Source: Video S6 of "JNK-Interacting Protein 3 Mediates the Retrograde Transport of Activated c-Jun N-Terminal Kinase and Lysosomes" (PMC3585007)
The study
The authors image tagged proteins and organelles in single sensory axons of intact, living zebrafish, and ask what the scaffold protein Jip3 (JNK-interacting protein 3) does in axonal transport by comparing wild-type fish with jip3 mutants.

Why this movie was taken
It is the wild-type example for the kinase JNK3, a binding partner of Jip3; a separate movie shows a mutant. A proximal part of a posterior lateral line axon is filmed at 2 days post-fertilisation, in an embryo mounted in agarose with tricaine. The axon expresses JNK3 fused to mEos (green form, shown here in grey) from a neuron-specific neurod promoter; brightness reports where the tagged JNK3 is. Single panel, one confocal plane, 60x water objective. Coloured arrows added by the authors mark individual particles. The printed clock is in seconds, 0 to 85.264; the methods give 3–5 frames per second. Scale bar 10 µm. Other movies in the set have the cell body side to the left; this caption does not state the orientation.

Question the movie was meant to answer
Does tagged JNK3 move along a wild-type axon, and if so, in which direction or directions?

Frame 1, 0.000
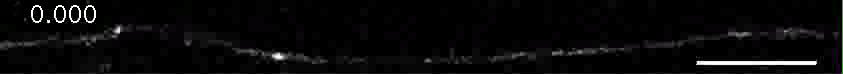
A sensory neuron of the posterior lateral line ganglion, behind the ear, sends this axon along the trunk to innervate the hair cells of the neuromasts; about 70 µm of its proximal part is in view. Proteins and organelles made in the cell body must be carried out along it, and worn organelles and signals must come back. In axons generally, microtubules lie with plus ends pointing away from the cell body, so kinesins drive outward (anterograde) transport and dynein drives return. JNK3 is a soluble, neuron-enriched stress kinase with no motor of its own, so long-range directed travel would imply that it rides on a motor-bound cargo, perhaps through a scaffold such as Jip3. The movie tests whether it does so in a normal axon, and which way.

At this moment tagged JNK3 is unevenly distributed: a faint, patchy signal follows the axon, and two brighter concentrations stand about 13 µm apart. The faint part is probably dispersed kinase plus small, unresolved cargoes, while the bright spots could be JNK3 gathered on vesicles or stationary clusters. The dim stretches may partly reflect the axon leaving the single focal plane. One frame cannot show which spots move, and the cell body side is not yet established.

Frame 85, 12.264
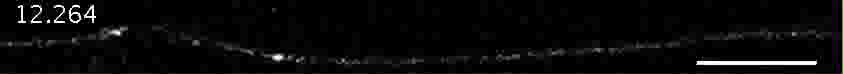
Over these 12 seconds the two large JNK3 concentrations make no net progress, so they behave as held or paused pools rather than cargo in long-range transport. The one nearer the scale-bar side shifts about 1 µm toward its neighbour during the first 6 s, then is back at its starting place by about 8 s. The other concentration and a small spot close beside it hardly move meanwhile, which argues against the whole axon sliding. A cargo tugged briefly by a motor while still tethered could do this, but so could JNK3 redistributing within an unresolved cluster.

Between and beyond these pools, faint JNK3 specks brighten and fade along the axon, and none can be followed confidently from one position to the next. Fast motor-driven cargo, which in other axons covers about 1 µm per second, may be among them, but dim signal and focus changes could look the same. Directed JNK3 transport is therefore not yet shown, in either direction.

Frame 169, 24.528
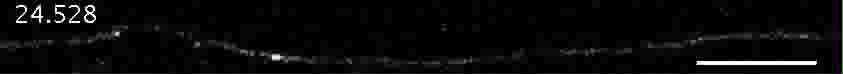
Much of the visible JNK3 remains parked: both large pools end a second 12 s stretch where they began it. The pool nearer the scale-bar side repeats its earlier behaviour, however: at about 16.5 to 17 s it jumps roughly 0.8 to 0.9 µm toward its neighbour, and by about 19 s it has returned. A second out-and-back excursion of nearly the same size and direction suggests a carrier that motors pull repeatedly while a tether, or opposing motors, bring it back. The neighbouring pool does not move meanwhile, so the axon is not sliding. A dimmer JNK3 spot, roughly midway between them, also keeps its place, although its brightness varies.

A small patch of freely diffusing protein would be expected to spread within seconds, so this persistence suggests that JNK3 is retained, perhaps on paused vesicles or an anchored scaffold. A fixed axon swelling holding more soluble kinase explains the far pool equally well, but fits the jumping one less easily.

Along the rest of the axon, the faint signal keeps changing, but no speck makes a convincing run. Transport of dim cargo therefore remains possible but unproven, and its direction is still open.

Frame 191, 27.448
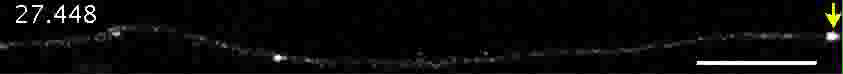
The axon now carries a compact, strongly JNK3-positive particle into the imaged stretch, the first good candidate for directed cargo. It emerges at the scale-bar end of the axon at about 26 s, and by 27.448 its leading edge has advanced about 0.8 µm toward the two parked pools. That averages roughly 0.7 µm/s, within the range of motor-driven transport in other axons. The advance is still short, and the particle was partly outside the view at first, so the speed is approximate.

The pools hold their places meanwhile, so the whole axon is not sliding. Because the signal arrives as a tight packet rather than a spreading front, JNK3 is probably concentrated on a vesicle or other membrane cargo pulled along microtubules. If the cell body lies opposite the scale-bar end, as in the companion movies, this would be retrograde travel, presumably by dynein. The authors' arrow supports that side: it is of the kind they use for a retrograde particle in the companion Jip3 movie, where the head is stated to lie on that side. A longer run is needed to establish sustained transport.

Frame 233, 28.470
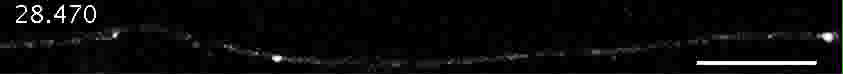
The JNK3-positive particle keeps going the same way, deeper into the imaged axon and toward the parked pools. Over this 1 s its bright core advances about 0.3 to 0.5 µm, while its rear dims where the signal had been strongest, so the packet is being displaced rather than simply brightening or spreading. That pace is somewhat below the earlier estimate of 0.7 µm/s. Motor-driven cargo commonly slows or pauses, for instance when motors detach or opposing motors engage, but over so short a step the difference could also be measurement error.

A faint JNK3 signal now lies just ahead of the core. It might be a stretched or second small cargo, but dim axonal JNK3 could look the same.

Both pools hold still, so the axon is not sliding. The continued one-way advance strengthens the case for motor-driven transport, probably retrograde if the cell body lies opposite the scale-bar end, though the total path is still only about 1 µm.

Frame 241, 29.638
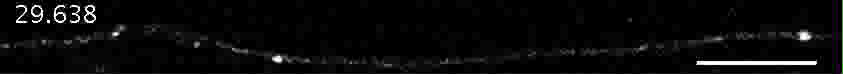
The JNK3-positive cargo speeds up into a clear run, moving about 2 µm farther toward the parked pools in 1.2 s, or roughly 1.7 µm/s. Both halves of the interval show the same one-way advance, so this is sustained movement. The slow pace in the last note was therefore probably a brief pause or hindrance, or an underestimate made while the particle was still partly at the edge of view.

The JNK3 stays packed together as it travels and leaves no bright residue where it entered. Diffusion would instead have spread it along the axon, so the kinase is most likely bound to a vesicle or other organelle that motors pull along microtubules. Fast axonal transport in other neurons reaches similar speeds.

The two pools stay in place, so moving and held JNK3 coexist in the same axon. Dynein-driven retrograde transport remains the likely reading, provided the cell body lies opposite the scale-bar end.

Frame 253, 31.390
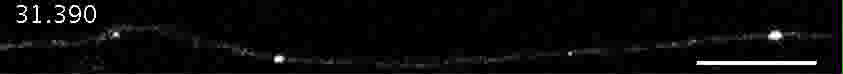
The JNK3-positive cargo continues its run without a visible stop or reversal, covering about 2.4 µm in 1.75 s, or roughly 1.4 µm/s on average. It advances at about 1.2 µm/s for the first 1.2 s, then at nearly 2 µm/s, though the final acceleration rests on steps of only about half a micrometre. Such variation could come from changes in the number of engaged motors or in local obstacles, but the frames cannot separate these.

The cargo has now travelled more than 5 µm since it entered, and its JNK3 remains bright and compact with no lasting trail. The kinase therefore stays with its carrier during transport, rather than being shed or exchanged noticeably on this timescale. Several motors working together, probably dynein if this is retrograde, would help keep the run unbroken.

Both parked pools remain still. A faint JNK3 speck ahead of the cargo appears only at the end, so it is not evidence of a second moving particle.

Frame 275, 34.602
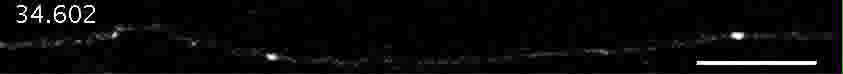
The JNK3-positive cargo keeps travelling one way but at a gentler pace, covering about 3.2 µm in 3.2 s, or roughly 1 µm/s. It moves at about 1.2 µm/s for the first second, slows to about 0.7 µm/s for the next, then recovers to about 1.1 µm/s, without stopping or reversing. The near 2 µm/s pace at the end of the last interval was therefore not sustained. A brief drag, such as fewer engaged motors, an opposing motor or crowding, could explain the dip, but measurement error contributes at these short steps.

After a run of more than 8 µm, JNK3 is still packed on its carrier, which supports stable attachment to the cargo.

The nearer parked pool shifts about 0.6 µm in the same direction late in the interval, while its neighbour stays put. This resembles its earlier reversible excursion, so it could be another tethered tug or the start of departure. The moving cargo is still far away, so contact did not cause it.

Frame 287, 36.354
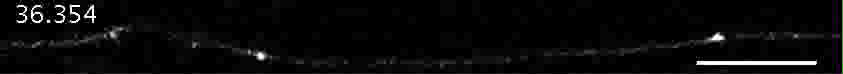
The nearer JNK3 pool now appears to be leaving its parking place. It creeps about 0.9 µm toward its neighbour in 1.75 s, a fairly steady 0.5 µm/s. With its earlier shift, it has gone roughly 1.5 µm, farther than its first reversible excursion. The neighbouring pool and a dim spot between them stay put, so the axon is not sliding. A tethered carrier whose motors have gained the upper hand would explain this slow start, but it could still spring back. If it continues, at least part of this pool was paused cargo rather than a fixed swelling.

The incoming cargo advances about 1.6 µm in the same direction, but unevenly. It peaks near 1.6 µm/s, then falls to about 0.3 µm/s by the end, perhaps entering a pause as motors detach or meet resistance. Because one carrier slows while the other, nearly 40 µm away, keeps moving, each is probably controlled locally. Both move in the presumed retrograde direction.

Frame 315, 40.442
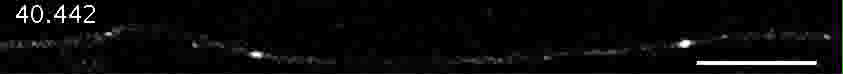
A second JNK3-positive particle, smaller and dimmer than the first, enters the axon from the scale-bar end at about 37.8 s and heads the same way. It advances about 0.9 µm, slowing from roughly 0.6 µm/s almost to a standstill by 40.442. Its short path makes it only a candidate carrier, but a repeated arrival suggests that the first was not a unique event.

The first cargo did not enter the pause suggested earlier: it covers another 2.8 µm at about 0.7 µm/s, ranging from about 0.5 to 0.9 µm/s. Its JNK3 stays compact over more than 12 µm of travel, as expected for stable attachment to a motor-driven organelle.

The nearer parked pool has not broken free, creeping only about 0.4 µm in 4 s. It has not sprung back either, so its carrier may be held between motor pull and a tether. Its neighbour, still until now, begins to edge the same way, by about 0.4 µm from 38 s, while keeping its JNK3. The dim spot between them stays put, so this pool too is probably a carrier under weak pull rather than a rigid swelling. All clear travel remains in the presumed retrograde direction.

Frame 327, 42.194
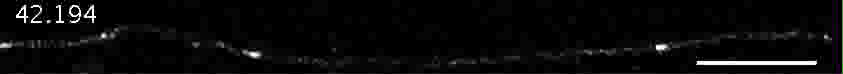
The axon may now be receiving JNK3 from its other end as well. A bright JNK3 spot appears at the end opposite the scale bar at about 41.6 s and persists to 42.194. If this is cargo entering, it would be travelling away from the presumed cell body, the anterograde, kinesin-driven direction. It has advanced too little to show movement, and focus or local accumulation could also explain it.

The first JNK3 cargo keeps its one-way run, covering about 2 µm in 1.75 s, or 1.1 µm/s. It slows to roughly 0.8 µm/s mid-interval, then recovers to about 1.4 µm/s, consistent with changing motor engagement or resistance.

The second, dimmer particle makes no headway, so it is paused if it is cargo. The nearer pool stays essentially in place, while its neighbour edges another 0.3 µm in the presumed retrograde direction. It has now crept close to 1 µm since 36 s, as slowly as the nearer pool did before it, so both pools behave as cargo that is restrained but not rigidly fixed.

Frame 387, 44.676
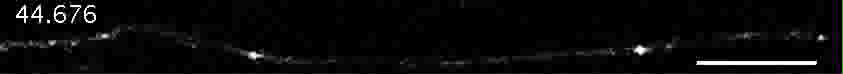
The axon now shows JNK3 travelling the other way, toward the scale-bar end. The bright spot that appeared at the opposite end moves about 1.9 µm inward by 43.654, roughly 1.3 µm/s, and the authors mark it with an arrow. Its original position dims as it advances, so this is displacement rather than local accumulation or focus. It dims but continues through successive positions to lie about 1.8 µm farther on by 44.676, among other faint JNK3 specks. The authors' arrow here is of the kind that marks an anterograde particle in the companion Jip3 movie, and the first cargo's matches the retrograde one. This supports a cell body on the entry side, making this anterograde transport, probably kinesin-driven.

The first cargo, presumably retrograde, advances about 1.5 µm at 1.1 µm/s, then only about 0.3 µm in the last second. With both pools still holding their places, opposite movements in one axon cannot come from tissue drift and imply separately driven carriers. The second incoming particle edges forward about 0.5 µm, perhaps resuming after its pause.

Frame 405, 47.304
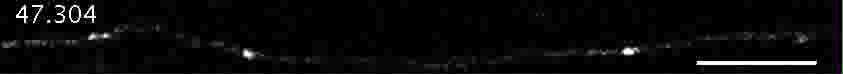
The presumed anterograde JNK3 cargo runs on until it reaches the parked pool nearest its entry point. A compact JNK3 spot advances through successive positions, about 3.5 µm in 2.6 s or 1.3 µm/s, which brings its path to roughly 7 to 8 µm. Such directed travel is strong evidence for motor transport, probably kinesin-driven if the cell body lies on that side. Its signal now abuts the pool and the two cannot be separated, so whether it stops, joins or passes is open.

The second cargo from the scale-bar end has resumed, covering about 1.6 µm at 0.6 µm/s; its earlier standstill was a pause. The first cargo slows to about 0.4 µm/s without reversing, and the pool nearer the scale bar creeps 0.5 µm the same way, still probably restrained. The dim spot between the pools stays put, so JNK3 carriers move both ways, each at its own pace, in an axon that is not sliding.

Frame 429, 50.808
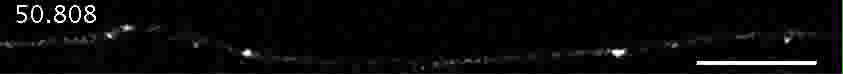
The held JNK3 pool near the presumed cell body now seems to release or let through an outward-moving carrier. The newly arrived JNK3 and the pool stay together for about 2 s. Then, from 49.640, a bright spot advances about 2 µm in 1.2 s (roughly 1.7 µm/s) toward the scale-bar end, leaving a dimmer JNK3 spot behind. The incoming cargo probably paused and resumed past the pool, but a carrier already parked there could have departed instead, because their signals overlapped. Either way, this favours more than one carrier over a single fixed swelling, with kinesin the likely motor if this is anterograde.

Both presumed retrograde cargoes slow. The first creeps about 0.8 µm at only 0.25 µm/s, with its JNK3 still compact; the second covers about 1.1 µm, then nearly halts. The other pool and the dim spot between the pools hold still, so carriers pause and restart individually, probably through local motor engagement or resistance.

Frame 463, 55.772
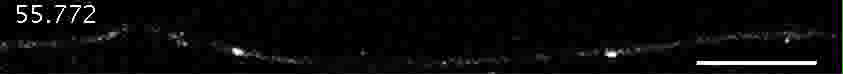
The presumed anterograde carrier keeps going after a short pause, while most other JNK3 carriers stop or creep. It loses its fast pace, moving only about 0.5 to 1 µm until roughly 53 s, then dims but can still be followed through successive positions at a little over 1 µm/s. By 55.772 it lies about 4.5 µm beyond where it was at the start of the interval. Its dimming may reflect fewer JNK3 molecules or a slightly different focal depth. The dim spot between the pools also weakens and seems to slip about 1 µm the opposite way, so the two signals now meet and cannot be separated. The JNK3 left behind at the carrier's departure point stays put.

The first presumed retrograde cargo advances only about 0.5 µm in 5 s and stays compact, while the second stands still. Because neither disperses, a pause seems not to release their JNK3; the motors may be disengaged, opposed or blocked, but the frames cannot say which.

The pool nearer the scale bar holds until about 53 s, then creeps roughly 0.6 µm in the presumed retrograde direction. It is still moving in small tugs rather than breaking free.

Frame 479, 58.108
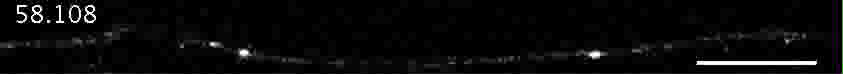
The first presumed retrograde cargo comes out of its pause: after barely moving for 0.3 s, it advances about 0.9 µm in the next 0.9 s, then slows to roughly 0.4 µm/s. Its JNK3 is as compact as before the pause, so the carrier kept both its kinase and its ability to be pulled, probably by dynein re-engaging.

The presumed anterograde carrier now separates from the dim JNK3 spot between the pools, which stays put. It runs about 2 to 2.5 µm toward the scale-bar end by 57.232, near 2 µm/s, then stalls and brightens just short of the nearer pool. Its path lines up with its approach, so the simplest reading is that it passed the held spot without being captured, although their signals briefly overlapped.

The pool nearer the scale bar slips about 0.5 µm back toward that end, mostly before the small carrier nears it. That reversal fits a tethered cargo springing back or an opposing motor briefly winning. The second incoming cargo remains paused.

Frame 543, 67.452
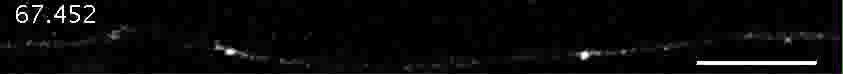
The axon's JNK3 carriers are mostly held or creeping, and two of them now meet. The small, presumed anterograde carrier resumes after its stall and advances roughly 1.2 µm by about 59.6 s, then abuts the pool nearer the scale bar. The pool meanwhile creeps the opposite way, about 1.1 µm in 9 s, with nearly half of that in the last 1.5 s, so it has more than recovered its earlier backward slip. Their JNK3 signals stay in contact as an elongated pair, and the smaller carrier, still on the presumed cell body side, is carried back by about 1 µm as the pool creeps. It therefore seems pushed, dragged or temporarily attached rather than merely stalled, though it could instead have reversed by its own motors.

The first presumed retrograde cargo crawls only about 0.85 µm, near 0.1 µm/s, without reversing, as if its motors were pulling against strong resistance. The second stays paused, and the JNK3 left near the opposite end holds its place, so the creeping is not the axon sliding.

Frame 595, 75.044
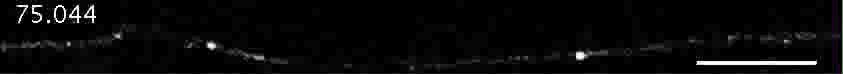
Two JNK3 carriers that met head-on now separate, apparently by passing each other. The dimmer one comes slightly apart on the presumed cell body side at about 68 to 69 s, the two merge at about 70 s, and by 71.248 a dimmer JNK3 spot has emerged on the scale-bar side of the bright pool. It continues that way for about 1.6 µm at 0.4 µm/s. Its earlier contact was therefore probably not lasting attachment, although a fragment splitting from the pool could look similar through the overlap.

The pool meanwhile jumps about 1.4 µm the opposite way in 1.7 s, then parks. It now lies nearly 6 µm closer to its neighbour than at the start, so it is slow, intermittently pulled cargo rather than a fixed axon swelling. The burst as the two separate may mean that crowding or mutual drag had been holding them.

A third presumed retrograde carrier, dim and small, emerges from beside the parked second cargo at about 71 s. It moves some 3 to 4 µm to about 74 s, then pauses. Because the parked cargo neither moves nor loses much JNK3, the newcomer probably passed it. The first cargo nearly stops, gaining only 0.4 µm. Local conditions evidently control each carrier, and opposing traffic can share this thin axon.

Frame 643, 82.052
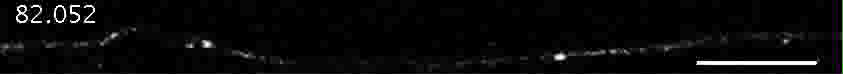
The axon's presumed retrograde traffic picks up: the third, dim JNK3 carrier leaves its pause at about 76 s and covers about 10 µm by 82.052, near 1.6 µm/s. It is closing on the first cargo from behind, and its long, steady run at a dim JNK3 level shows that fast transport does not need a heavily loaded carrier.

The first cargo restarts after a long near-standstill. It holds until about 78.5 s, then advances in two steps of about 0.7 µm with a brief stop between, gaining roughly 1.6 µm in 3.5 s. Its JNK3 is still bright and compact after more than 20 µm of travel, so even a long pause neither released the kinase nor ended the carrier's ability to be pulled. The steps could reflect motors, probably dynein, repeatedly engaging against an obstacle.

The small presumed anterograde carrier advances to about 77.5 s, then turns round and moves about 1.6 µm back toward the pool at roughly 0.4 µm/s. Such reversals fit opposing motors on one cargo; purified kinesin and dynein on the same vesicle are enough to produce them (PMC10662051). The nearer pool only wavers, while its neighbour and the second incoming cargo stay put, so these changes are local.

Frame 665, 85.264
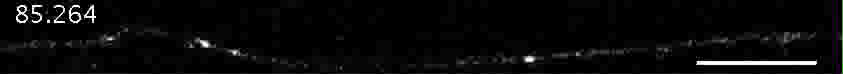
The first presumed retrograde JNK3 cargo turns its halting restart into a continuous run: it covers about 1.8 µm in the first 1.5 s, near 1.2 µm/s, then slows to roughly 0.4 µm/s without reversing. A pause of many seconds was therefore followed by travel nearly as fast as before it, as if the motors, probably dynein, had cleared an obstacle or re-engaged. After about 26 µm its JNK3 is still compact. The third, dim carrier follows it, covering about 3 µm at 1 µm/s and ending some 4 µm behind, so two carriers now travel the same way in series.

Both pools and the second incoming cargo hold their places, so these runs too are local. The small carrier that turned round continues toward the nearer pool, by another 1 µm or so at about 0.35 µm/s. Its reversal is therefore sustained rather than a brief slip.

Over the movie, tagged JNK3 in this wild-type axon travels both ways on discrete carriers, with long pauses and one reversal. The cell body side is not stated for this movie, but the authors' arrows agree with the assumed one. Jip3's role is not tested here.

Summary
In this posterior lateral line axon, tagged JNK3, a kinase with no motor of its own, travels on discrete carriers probably pulled along microtubules. Until about 26 s only two held pools and faint, untrackable signal were evident, though the nearer pool twice jumped out and back. A bright JNK3 cargo then entered from the scale-bar end. It averaged about 1 µm/s between 29.638 and 42.194, crawled or paused for much of 47–78 s, then restarted, covering about 26 µm without visible reversal. A second, dimmer cargo entered at about 37.8 s, moved some 4 µm in stages, then stayed parked from about 50 s. A third, dim one emerged beside it at about 71 s and from 76 s ran the same way at up to 1.6 µm/s. From 41.6 s a small cargo ran the opposite way at about 1.3 µm/s and reached the far pool by 47.304; a carrier left that pool at 49.640. This carrier passed a dim held spot, met the nearer pool at about 60 s, was carried back with it, apparently passed it by 71.248, then reversed at about 77.5 s. The nearer pool crept almost 6 µm in all; the far pool shifted only about 1 µm and returned, so the axon was not sliding. Each carrier's motors and local restraints probably set its pace.

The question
Yes: tagged JNK3 moves in a wild-type axon, in both directions. The first cargo's displacement through 29.638, 42.194, 55.772 and 85.264 is unmistakable, and the third carrier repeats that direction. Opposite movement rests on dimmer JNK3, best shown from 42.194 to 47.304 and from 49.640 to 57.232; only its passages through the two pools are hidden by overlap. If the cell body lies opposite the scale-bar end, as in companion movies, three cargoes are retrograde and the small one anterograde. This caption does not state it, but the authors' arrows on the two directions match those for retrograde and anterograde particles in the companion Jip3 movie. One axon cannot give frequencies, and this movie does not test Jip3's role.

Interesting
1. JNK3 load differs about threefold or more among carriers going the same way: the first presumed retrograde cargo is bright, but the second and third are no brighter than the anterograde one. Carrier type may therefore matter more than direction. A companion caption reports that much retrograde JNK3 travels with lysosomes, so the bright cargo could be a lysosome. Confidence is low, with so few carriers. Two-colour imaging with lysosome and other vesicle markers, comparing JNK3 per carrier across many axons, would test it.

2. JNK3 stays compact through pauses lasting many seconds, suggesting stable retention on its carrier. Confidence is moderate, because molecules could exchange unseen. Photoconverting mEos on one paused carrier would show whether the converted kinase leaves and green kinase replaces it.

3. Carriers stall where others are parked: the small carrier was held and carried back by the nearer pool, which jumped about 1.4 µm as the two apparently passed. Crowding or tethering in a thin axon could explain this. Confidence is low: overlapping signals may have exchanged or split. Faster two-colour imaging with microtubule and organelle labels, comparing pause sites across many carriers, would test it.

